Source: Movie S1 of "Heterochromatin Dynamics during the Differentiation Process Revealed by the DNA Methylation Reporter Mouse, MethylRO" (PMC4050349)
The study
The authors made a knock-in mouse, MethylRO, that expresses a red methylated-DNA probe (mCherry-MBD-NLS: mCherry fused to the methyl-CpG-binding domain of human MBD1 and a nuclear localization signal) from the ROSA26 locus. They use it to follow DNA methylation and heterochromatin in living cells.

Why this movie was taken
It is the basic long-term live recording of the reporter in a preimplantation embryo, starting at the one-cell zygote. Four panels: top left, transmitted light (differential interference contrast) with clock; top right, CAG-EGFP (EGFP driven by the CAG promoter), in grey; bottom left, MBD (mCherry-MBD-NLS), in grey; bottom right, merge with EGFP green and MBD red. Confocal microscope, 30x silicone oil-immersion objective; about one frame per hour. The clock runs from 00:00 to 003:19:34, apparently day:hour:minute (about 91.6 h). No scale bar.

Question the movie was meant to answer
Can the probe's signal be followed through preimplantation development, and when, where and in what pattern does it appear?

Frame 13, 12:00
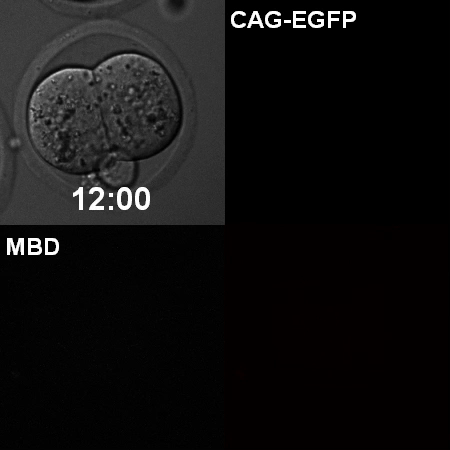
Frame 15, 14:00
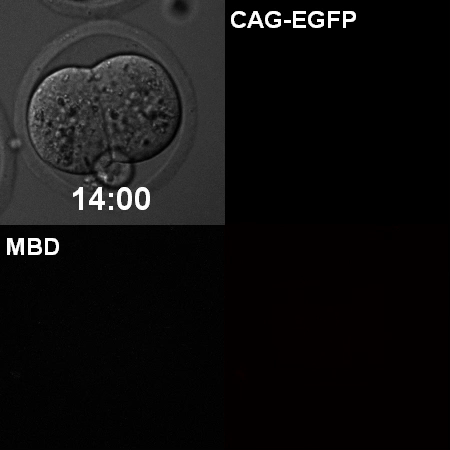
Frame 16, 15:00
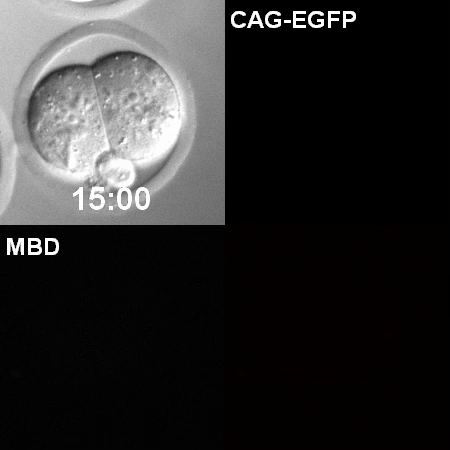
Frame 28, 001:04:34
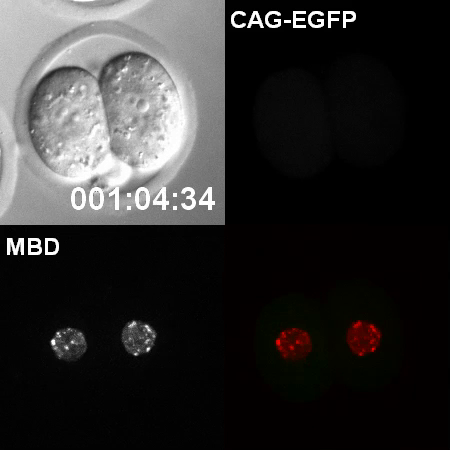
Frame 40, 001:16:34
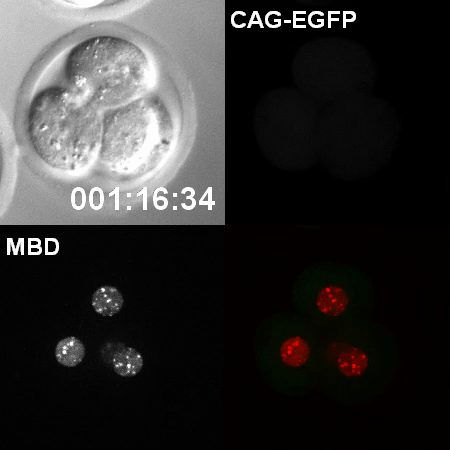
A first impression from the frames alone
Sister asynchrony arises within mitosis: both enter together, one stays condensed at least three hours longer. Seen: both nuclei gain MBD probe together in interphase and both have lost their compact nuclear signal by 001:05:34. One sister has divided by 001:08:34. The other still holds a radial chromosome rosette at 001:10:34 and divides by 001:11:34. Established: unattached or misaligned chromosomes can hold the spindle checkpoint. Inference: the lag comes from slow mitotic exit rather than unequal interphase timing, so the cause probably lies in the spindle or chromosomes of one cell. The rosette could be a metaphase plate seen end-on, so misalignment is not shown. The faster sister also stays condensed for at least two hours, so a general slowing by imaging may add to a cell-specific defect.

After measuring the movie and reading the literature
Sister embryo cells enter division together, finish apart
In one filmed mouse embryo, the two cells of the two-cell stage began dividing within the same hour, but one finished 2-4 hours after its sister, and stray chromatin seen afterwards near its descendants hints at, without proving, faulty chromosome sharing.

What is not tested comes first: no movie here carries a spindle marker, checkpoint inhibitor or unlit control together with this event, so its cause stays open. 

The event itself is plain. Both blastomeres have intact nuclei in frame 28 and none in frame 29, in fluorescence and DIC. The left cell has divided by frame 32. The right cell keeps condensed chromosomes as a rosette in frames 32-34 and has divided by frame 35. At one image per hour this gives 2-4 h for the left, 5-7 h for the right, and an exit gap of 2-4 h. "At least three hours" is nominal.

This is one sister pair. Of the two pairs filmed every 5 min, none repeats it: in mmc4 entry is staggered by about 65 min but each mitosis takes about 45-50 min to anaphase; in mmc5 the sisters enter together and part after about 95-120 min. mmc7 shows no multi-hour gap, but not all its cells can be seen. Published medians are 57-76.5 min. The right cell is clearly outside this range; the left cell is probably slow too, though its lower bound nearly meets mmc5.

The inference that the lag arises in mitotic exit, not in interphase, holds for this pair. The step to a chromosome or spindle fault is only suggested. One of the two slow-cell daughters carries a chromatin tail at frame 35, while neither fast-cell daughter does, and a detached probe-positive body lies near slow-line cells in frames 50-53. Against this, a transient tail appears in a normal-length mmc5 division, the bud measure has false positives in normal nuclei, tail and body were not linked, and the rosette may be a well-formed plate viewed end-on. 

Light or culture may have slowed both cells; it does not by itself explain a difference between sisters, and all four next mitoses in this embryo last under two hours. Reports disagree on how strong the checkpoint is at this stage, so its involvement is a guess.

Both slow-line daughters also cleave late, about 15 h after their birth against about 12 h in the fast line. Carry-over of delay, aneuploidy and ill health cannot be told apart.

Figure 5A prints the rosette stage at 33 h without comment, and keyword searches of text and supplement found no mention of unequal mitoses. The nearest paper opened, PMC6972754, already describes segregation errors and micronuclei in live early mouse embryos. What is left is a single well-bounded example.

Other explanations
1. General light or culture slowing plus chance difference between sisters (about 30%). For: the fast sister takes 2-4 h, at or above the mmc5 upper value of about 2 h (its lower bound almost touches it, so slowness of the fast sister is probable, not proven); light prolongs mitosis in human cells (abstract only). Against: equal illumination of sisters; 4 of 4 next mitoses in this embryo take under 2 h while imaging goes on.
2. Normal rare variation without any fault (about 10%). For: only 4 cells were timed for comparison. Against: 5-7 h lies far outside them and the published medians.
3. Unequal interphase timing (under 3%): both nuclei break down in one frame interval. mmc4 shows what that looks like.
4. Display or sampling artefact (under 2%): clock even here, DIC agrees, Figure 5A shows the same state.
5. Probe burden: not separable; mmc4 and mmc5 also carry the probe and divide within about 2 h.

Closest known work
Nearest: PMC6972754 (opened by passages): misaligned and lagging chromosomes and micronuclei in early cleavage of live mouse embryos, with survival to blastocyst. Same kind of error; the passages read do not compare mitotic length between sisters. 
PMC5575289 (opened by passages): 2-cell NEBD-anaphase median 57 or 76.5 min; sets the normal range. 
PMC10965688 (opened by passages): 2-cell average 1.23 ± 0.52 (unit printed as %, evidently hours); weak checkpoint; low nocodazole delays anaphase, which the authors attribute more to the spindle. 
PMC3123354 (opened by passages): checkpoint components are needed for timing and fidelity in cleavage, the opposite emphasis. 
Not opened: PMC5563281 (abstract; AurkB/C level in one 2-cell blastomere changes its mitosis), PMC10620154, PMC9174281. 
Left as new: only an undrugged instance with both sisters timed from shared entry, in one embryo.

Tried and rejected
Unequal interphase: rejected. Repeated or spliced frames: rejected for frames 20-44. Display scaling: rejected, DIC agrees. Constant imaging slowdown as sole cause: weakened, 4 of 4 next mitoses under 2 h. Ring-profile bud measure: useful only at frames 35-36; false positives at Movie S1 frames 33-34, one mmc4 telophase nucleus (6.5) and mmc5 (4.9). Identity of the tail (35-38), the bud (44-48) and the detached body (50-53): not established. First mitosis: not measurable. Close-up in a check mis-centred, not used. mmc7 first counted as a full test, now treated as weak.

